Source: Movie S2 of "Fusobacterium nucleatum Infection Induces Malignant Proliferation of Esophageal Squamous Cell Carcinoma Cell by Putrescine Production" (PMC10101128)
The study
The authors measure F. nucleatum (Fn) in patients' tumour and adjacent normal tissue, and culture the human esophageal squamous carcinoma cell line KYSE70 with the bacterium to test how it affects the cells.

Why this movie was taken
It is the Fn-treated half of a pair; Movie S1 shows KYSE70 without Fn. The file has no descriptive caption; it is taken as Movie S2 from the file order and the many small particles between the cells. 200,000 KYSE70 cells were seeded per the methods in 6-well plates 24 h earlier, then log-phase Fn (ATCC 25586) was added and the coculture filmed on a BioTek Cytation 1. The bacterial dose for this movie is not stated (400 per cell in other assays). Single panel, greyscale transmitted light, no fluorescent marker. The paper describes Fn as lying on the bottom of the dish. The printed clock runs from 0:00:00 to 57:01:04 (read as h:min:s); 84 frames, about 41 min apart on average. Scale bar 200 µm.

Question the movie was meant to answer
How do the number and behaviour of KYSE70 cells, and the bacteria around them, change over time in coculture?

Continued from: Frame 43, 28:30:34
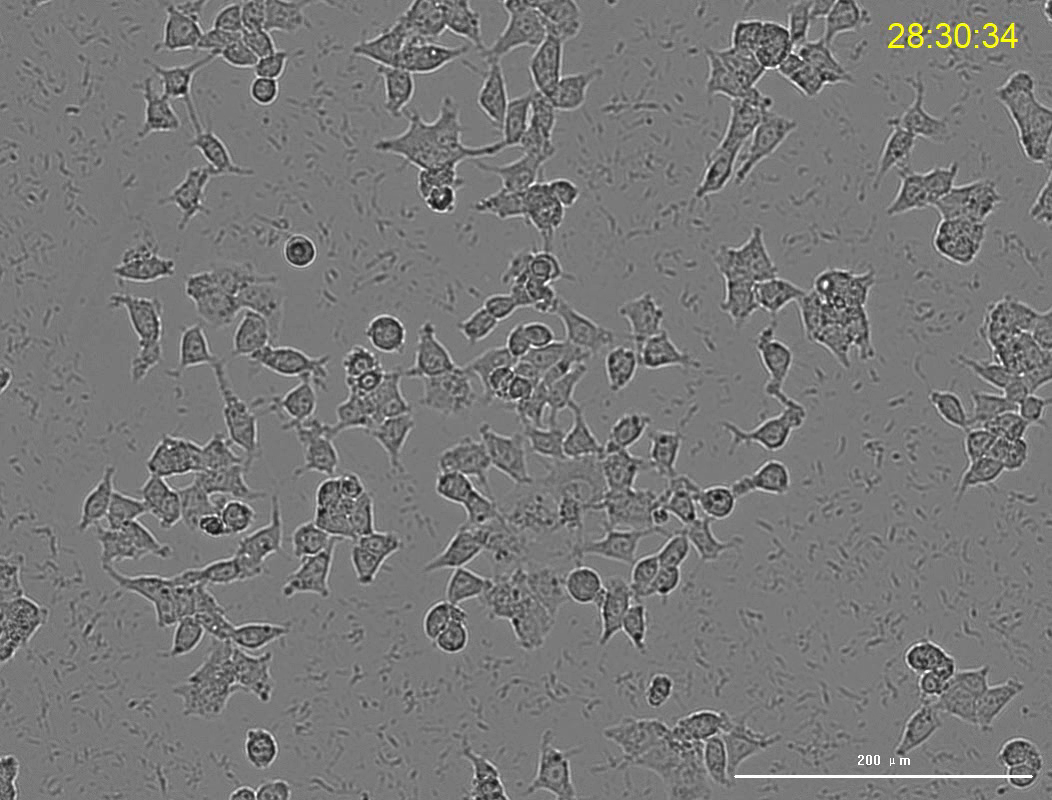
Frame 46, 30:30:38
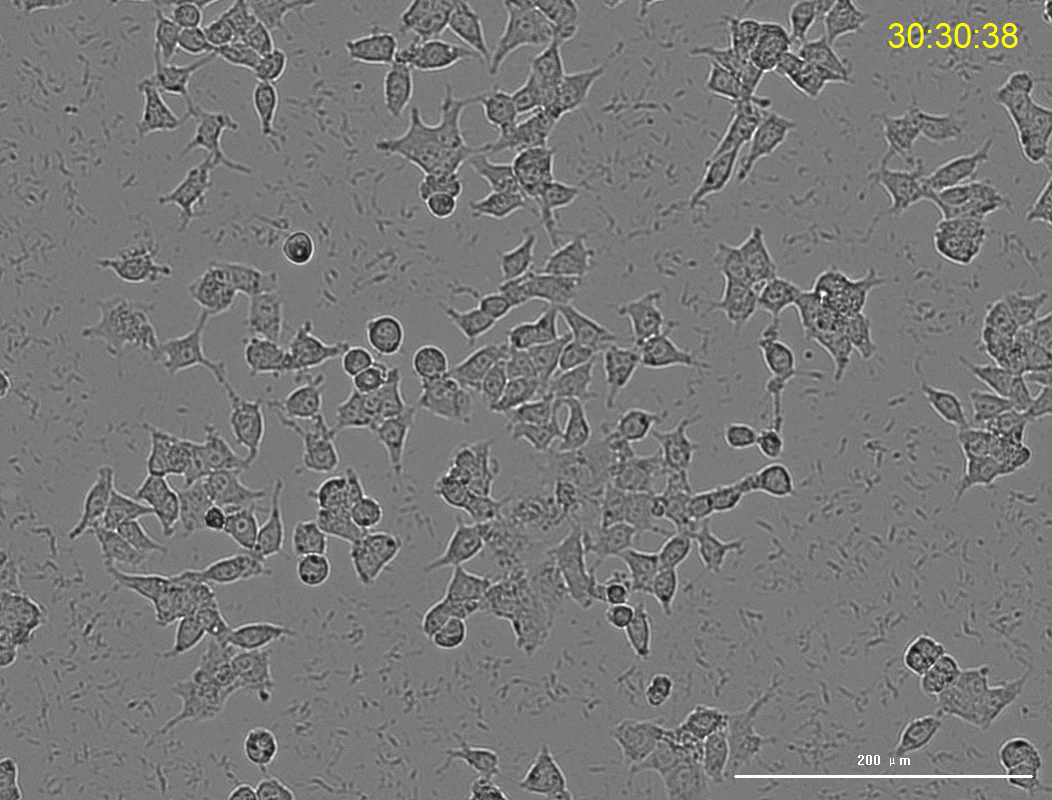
KYSE70 cells keep dividing at 30.5 h, with about four or five divisions finished or apparent in 2 h. The round cell at the central group's right edge splits by 29 h, and its daughters have flattened into a chain by 30 h. A flat cell left of centre rounds by 29 h, is cleaving at 30 h and has respread half an hour later. The angular cell on the right becomes two round cells. Small round cells in the central island also flatten into angular neighbours, probably by rebuilding integrin adhesions and junctions. Newly rounded cells nearby may divide next.

Blebbing proves reversible again: the pair below the lone centre-left cell is smooth by 29 h, though still round. That lone cell blebs once more, recovers and remains undivided.

The two dark bodies diverge. One appears to spread, supporting a viable daughter, while the other stays small, dark and compact, possibly dying.

The left-hand cell still carries its beaded clump of probable Fn rods, and similar beading lies over a flat cell in the central island. Rods have nearly gone from the dish the left-hand cell has crossed, but remain dense where no cell has been.

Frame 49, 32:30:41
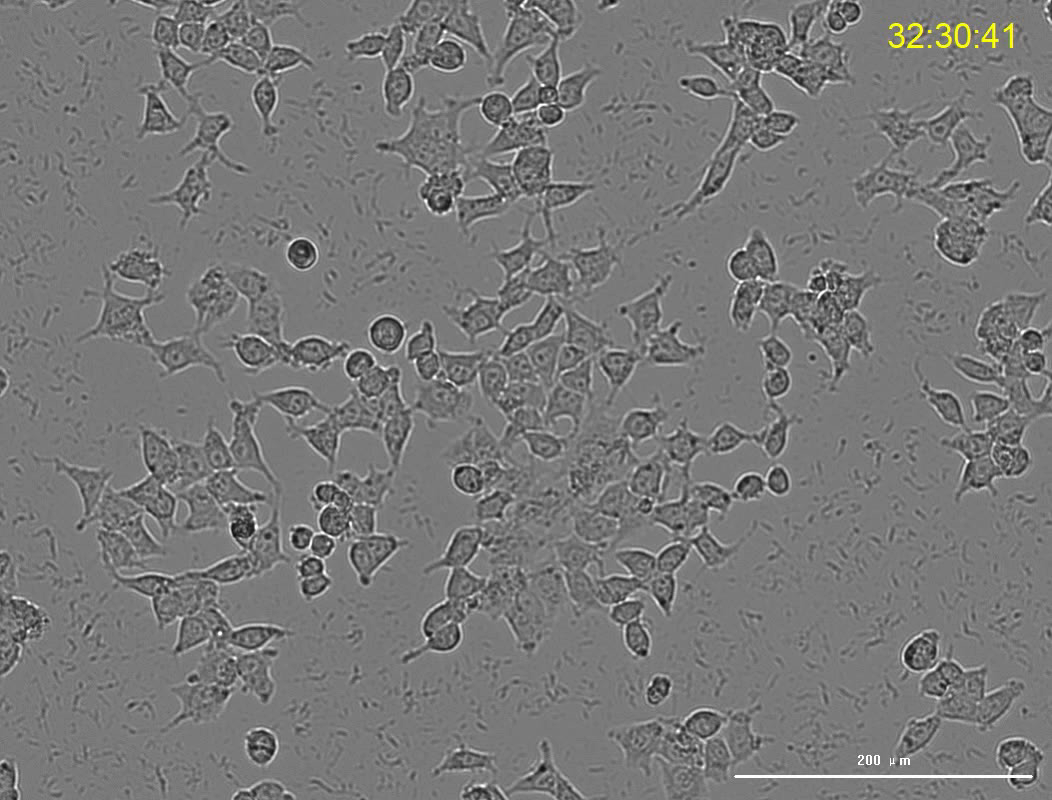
KYSE70 cells go through another dense burst of division, with about nine splits finished or apparent in 2 h, so 32 h with Fn still leaves mitosis working. The round cell at the central island's left edge is two blebbing daughters by 31 h and is spreading again by 32 h. In the stacked pair to its lower left, the bottom cell divides by 31 h, then the upper one rounds and splits by 32.5 h; such staggered timing would fit sisters drifting out of step. The round cell ending the central chain also divides, as do cells in the right-hand groups. Another cell left of the pale central area is newly round.

The lone centre-left cell remains round and undivided, possibly arrested or poorly attached. The cell just below it blebs at 32 h, then smooths.

The small dark body becomes coarse and knobbly against its neighbours, strengthening the case for death, though engulfment or overlap is possible. The mass at the left edge also roughens; blebbing or a coat of rods could do this.

Probable Fn rods remain gathered in beaded clumps on the left-hand migrating cell and on a flat cell in the central island. Dish those cells have crossed stays nearly clear, while rods lie undisturbed elsewhere.

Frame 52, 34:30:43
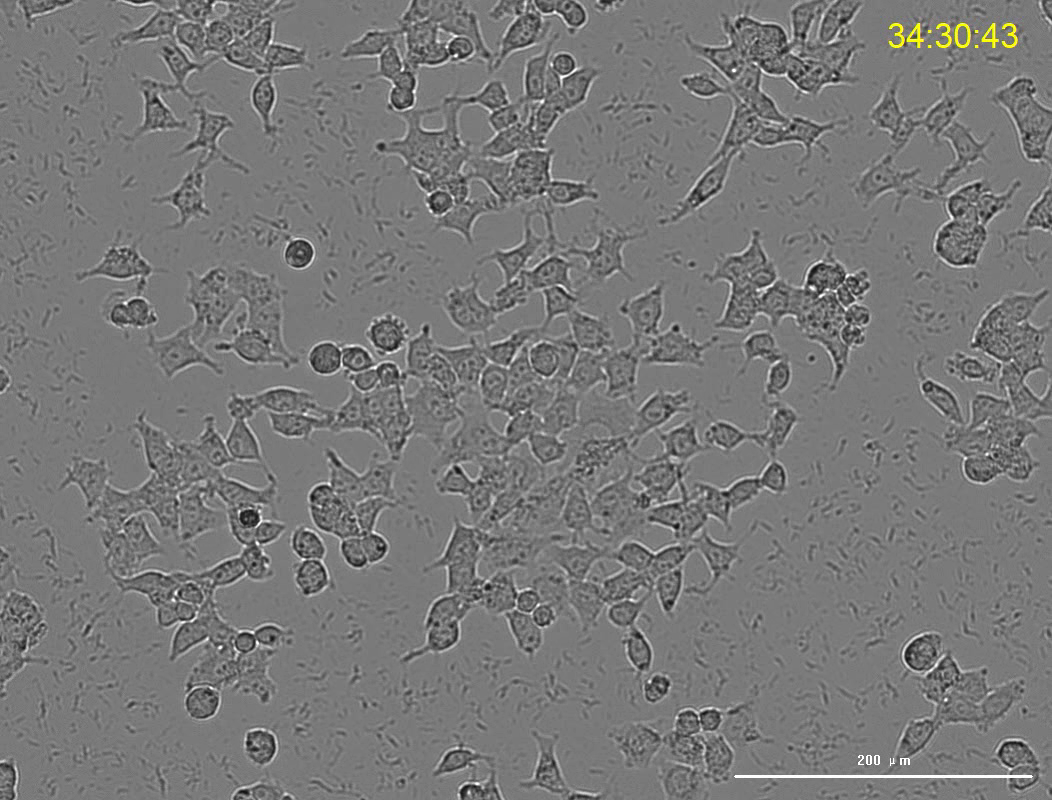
KYSE70 cells keep up a dense wave of division at 34.5 h, with about eight splits finished or apparent in 2 h. At the far left, an angular cell rounds by 33.5 h and is two small daughters by 34 h. The round cell in the pale central area divides and its progeny are angular by 34 h, while the large round cell in the bottom group splits by 34 h. Round cells in the right-hand group flatten over an hour, probably by rebuilding integrin adhesions.

Rounding is not always mitotic: one spindle cell left of centre rounds and blebs, then respreads undivided. Both recent daughter pairs from the stacked cells are single round bodies within about 1 h of their last split. Tight compaction is possible, but two neighbouring pairs rejoining points to failed cytokinesis, which would leave binucleate cells.

The dark body shrinks to a compact remnant against its neighbours, consistent with apoptosis and perhaps engulfment. The left-edge mass flattens again, so its roughening was not death. The large round cell left of the central island blebs again, undivided.

The left-hand migrating cell still carries its beaded clump of probable Fn rods over nearly cleared dish; rods away from moving cells are unchanged.

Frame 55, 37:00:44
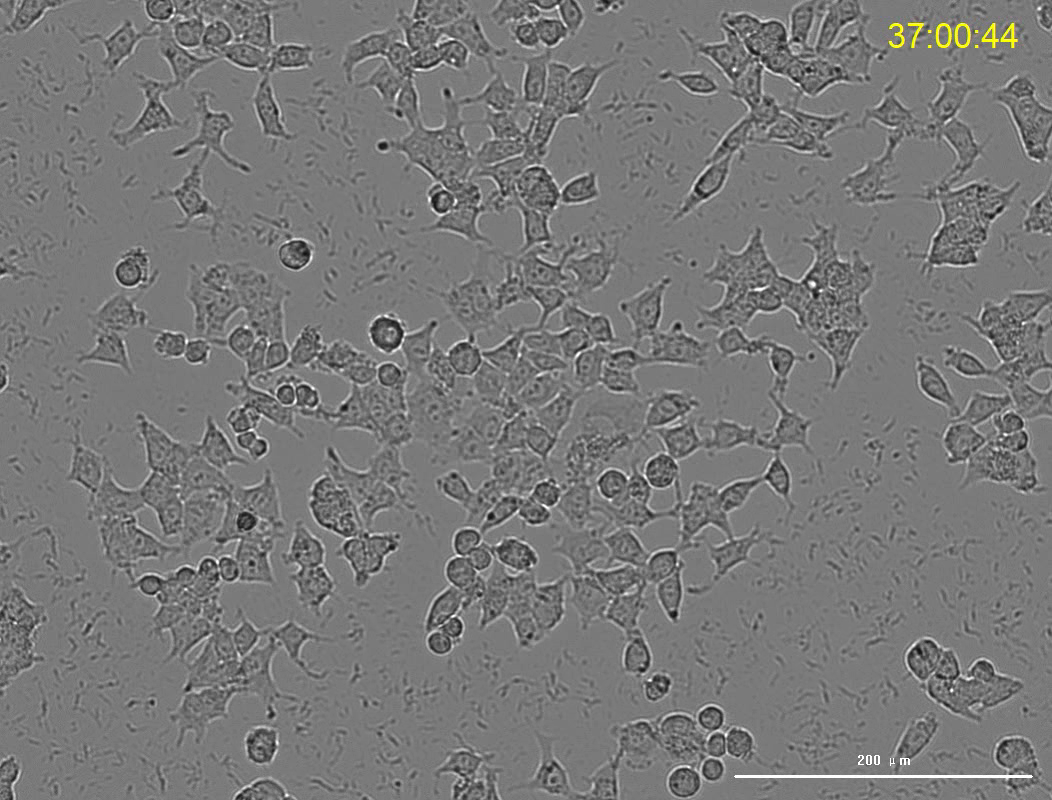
KYSE70 cells are in their densest burst of division so far, with at least ten splits finished or apparent in 2.5 h, so 37 h with Fn still leaves the cycle running. In the central island, one round cell is two daughters by 35.5 h and two more split by 36 h; all are flattening by 37 h. Below it, a cluster rounds together, yields small daughters by 36 h and is angular an hour later, probably through rapid integrin re-adhesion. The angular cell beside that cluster rounds by 36 h and has split by 37 h. Two central cells are newly round.

Long-rounded cells can also recover adhesion: two at the centre-left and one at the lower left spread without clear division. The stacked bodies spread too, each still apparently single, so failed cytokinesis remains possible. The knobbly right-hand cells flatten into their island, so they were not dying. The large blebbing cell stays undivided, and the dark remnant persists.

The left-hand cell that gathered Fn rounds up by 35.5 h with its beaded clump still attached, so the clump is bound to the cell or held inside it. Rods elsewhere lie unchanged on dish that cells have not crossed.

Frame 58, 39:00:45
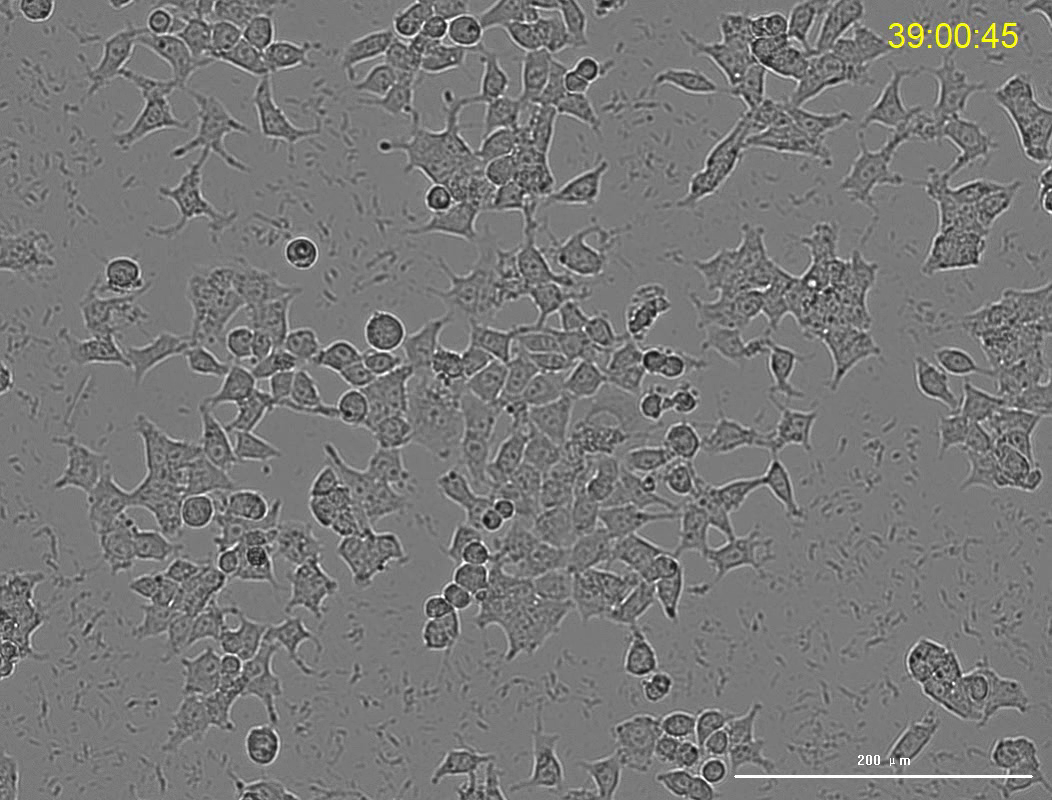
KYSE70 cells remain strongly proliferative at 39 h, with about seven divisions finished or apparent in 2 h. Three fall close together at the central island's right edge. An angular cell there is a round pair by 38.5 h and its daughters bleb as they elongate, while a second blebbing pair has formed just below. Beneath that, a round cell splits between 38.5 and 39 h. A spindle cell in the upper-right group rounds by 37.5 h and is stretched again by 38.5 h, probably as two cells.

Adhesion recovers in the left-hand round pairs, which become angular and link into chains toward the central island. It is reversible, though: the rod-carrying cell at the upper left spreads by 38.5 h, then re-rounds without clear division. The large blebbing cell becomes smooth but remains single. The dark remnant looks coarser and moves with its neighbours, consistent with engulfment.

Fn rods are now sparse exactly where cells have been. Bare dish that cells covered and left has about half the rod density of dish never covered, which is as full as at 21.5 h. In other work, migrating cells likewise clear beads along their paths (PMC2195451). Some rods ride on cells as beaded clumps; uptake is not visible here.

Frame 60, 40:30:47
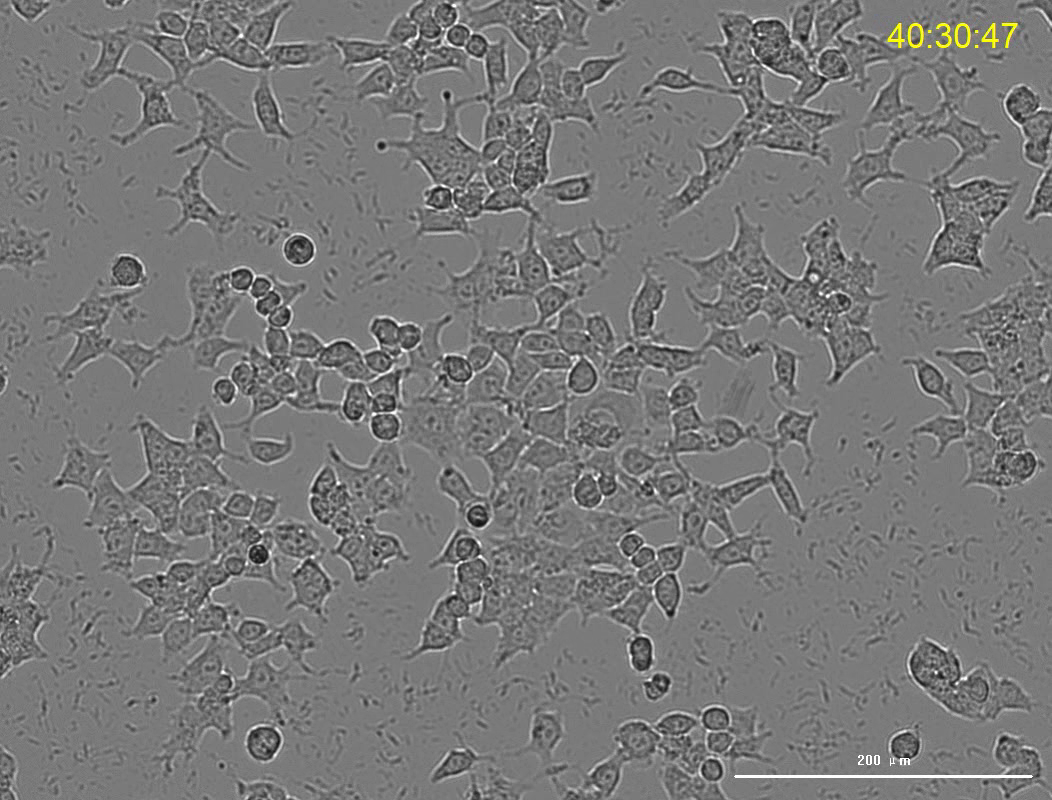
KYSE70 cells keep dividing at 40.5 h, with about six or seven splits finished or apparent in 1.5 h. The large round cell left of the central island, smooth at 39 h, becomes lobed by 39.5 h and is two round bodies by 40.5 h. Delayed mitosis now fits its long rounding better than permanent arrest, though I cannot say what held it up. At the top of the left island, flat cells give way within an hour to a string of four small round ones, probably two cells dividing almost together. A similar string forms at the central island's lower right.

The blebbing daughters at that island's right edge flatten and elongate, rebuilding adhesion as earlier daughters did. The small dark pair lower in the centre instead becomes one round outline; overlap or failed cytokinesis could explain it. A spindle cell near the bottom right rounds up and may divide next.

The dark remnant persists. The rod-carrying cell at the upper left stays round with beads at its edge, possibly entering mitosis. Fn rods lie unchanged on dish that cells have not crossed.

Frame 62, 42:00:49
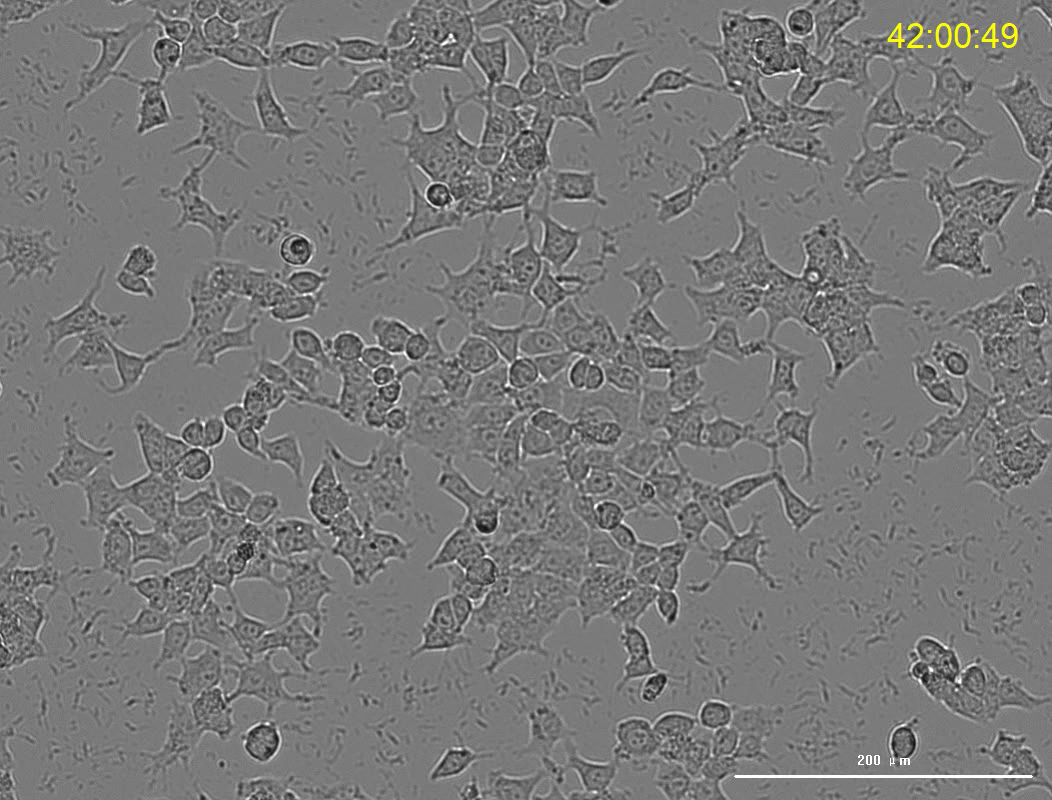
KYSE70 cells are in another dense burst of division at 42 h, with about eight splits finished or apparent in 1.5 h. A central-island cell rounds by 41 h and is two by 42 h, while the round cell just above it is freshly cleaved. An angular right-hand cell also rounds, then gives small daughters. The string of four atop the left island flattens within 1.5 h, so these cells still regain adhesion quickly.

The isolated round cell at the far left, which has carried gathered Fn, splits by 41 h. At 42 h one touching daughter is covered in beads while the other is smooth, so the clump passes almost wholly to one daughter, and carrying it did not prevent division.

Two outcomes are less clear. Near the bottom right, a round cell becomes two touching bodies by 41 h but one oval outline by 42 h; overlap or regressed cytokinesis, which would leave a binucleate cell, could explain it. The lone round cell above the left island keeps the dark, shifting inclusion inside a paler rim that it has had for many hours; vacuolation or a cell inside another fits this slow course better than acute death.

The dark remnant turns coarser, consistent with continued breakdown.

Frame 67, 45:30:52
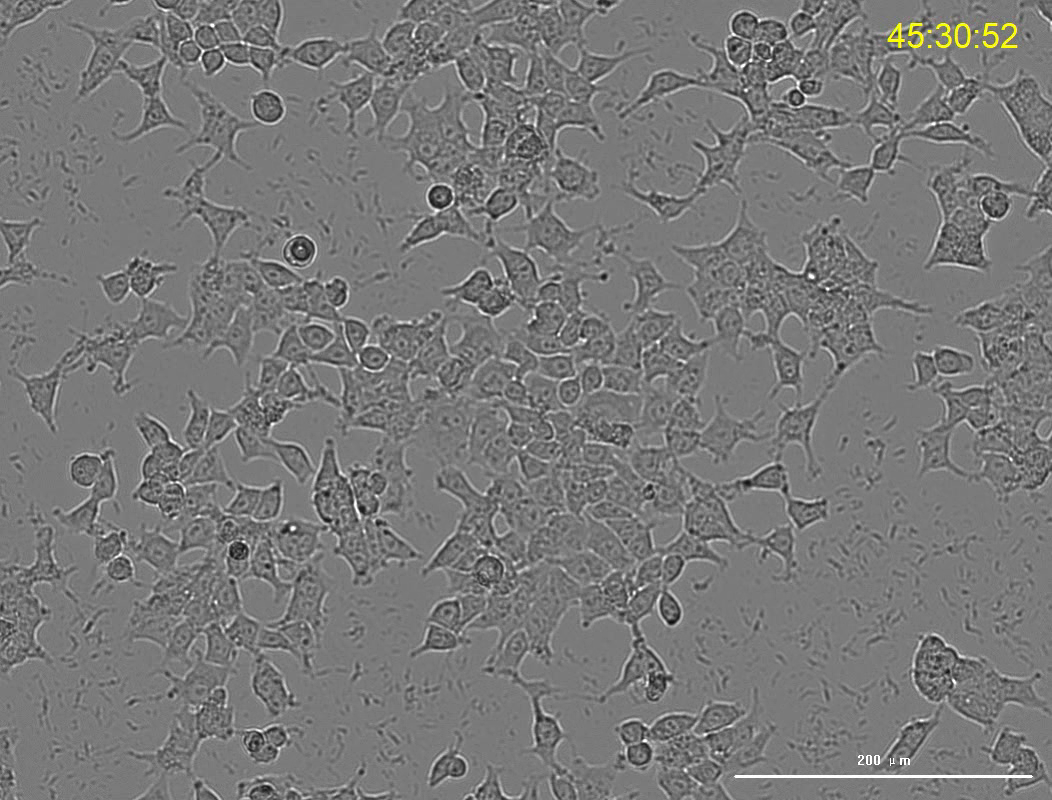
KYSE70 cells keep dividing and packing their islands, with at least eight splits finished or apparent in 3.5 h. At the far left, a flat cell rounds by 42.5 h, is two daughters by 43 h and has respread by 45.5 h. An upper-right cell and the tailed cell beneath the dark round cell in the upper centre follow the same course. Small round cells along the central island's upper edge flatten into polygonal neighbours, probably as integrin adhesions and junctions re-form.

Division sometimes goes wrong. The lone round cell at the bottom left is two-lobed at 43 h but single again at 44 h, as it was after 17 h, and it has grown from about 19 to 29 µm across. Repeated failed cytokinesis, which would make it multinucleate, is the likeliest reading. One large cell at the central island's top rounds by 44 h and half an hour later is about three small bodies; tripolar mitosis, a neighbour or blebs could explain it.

The oval cell near the bottom right spreads as one spindle, so it was viable. The dark-cored cell neither lyses nor spreads, and the dark remnant is compact again. One far-left daughter still carries the beaded Fn clump; its sister stays smooth.

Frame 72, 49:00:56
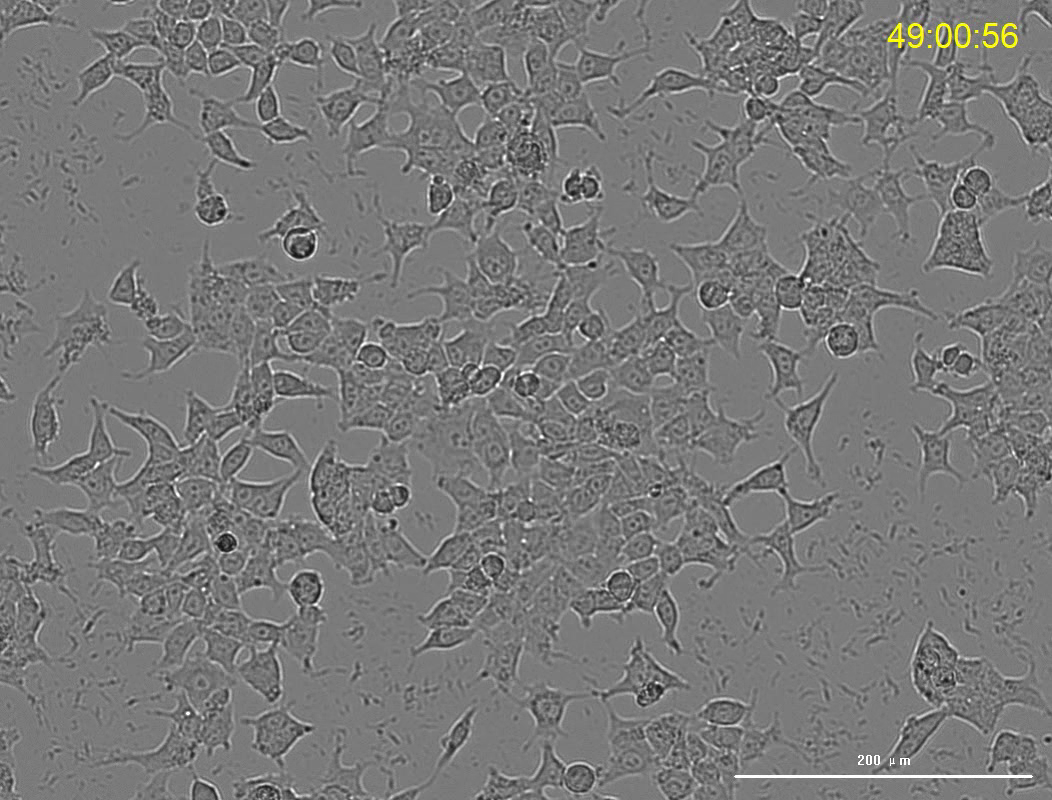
KYSE70 cells are still multiplying briskly at 49 h, with about eight divisions finished or apparent in 3.5 h. The rounded cell at the left has split by 46 h, and its progeny become stretched cells. A cell low in the central island divides by 46.5 h. Three others, beside the curved granular group, above the central island and in the right-hand pair, are round by 48 h and are small daughters by 49 h. Three more cells have newly rounded around the right-central group, probably entering mitosis.

One large cell below the left island is round by 47.5 h and becomes two or three small bodies by 48 h, but a single round one remains prominent at 49 h. Its partners may have flattened beneath it, though regressed cytokinesis is possible.

Small round cells at the upper right flatten into their island, probably by rebuilding adhesions. The dark-cored cell still persists, now touched by a spread neighbour, so it has not visibly lysed. The dark remnant also remains.

Probable Fn rods stay gathered in beaded clumps on a far-left daughter cell and a flat central cell, while rods lie scattered only on dish the cells have not crossed.

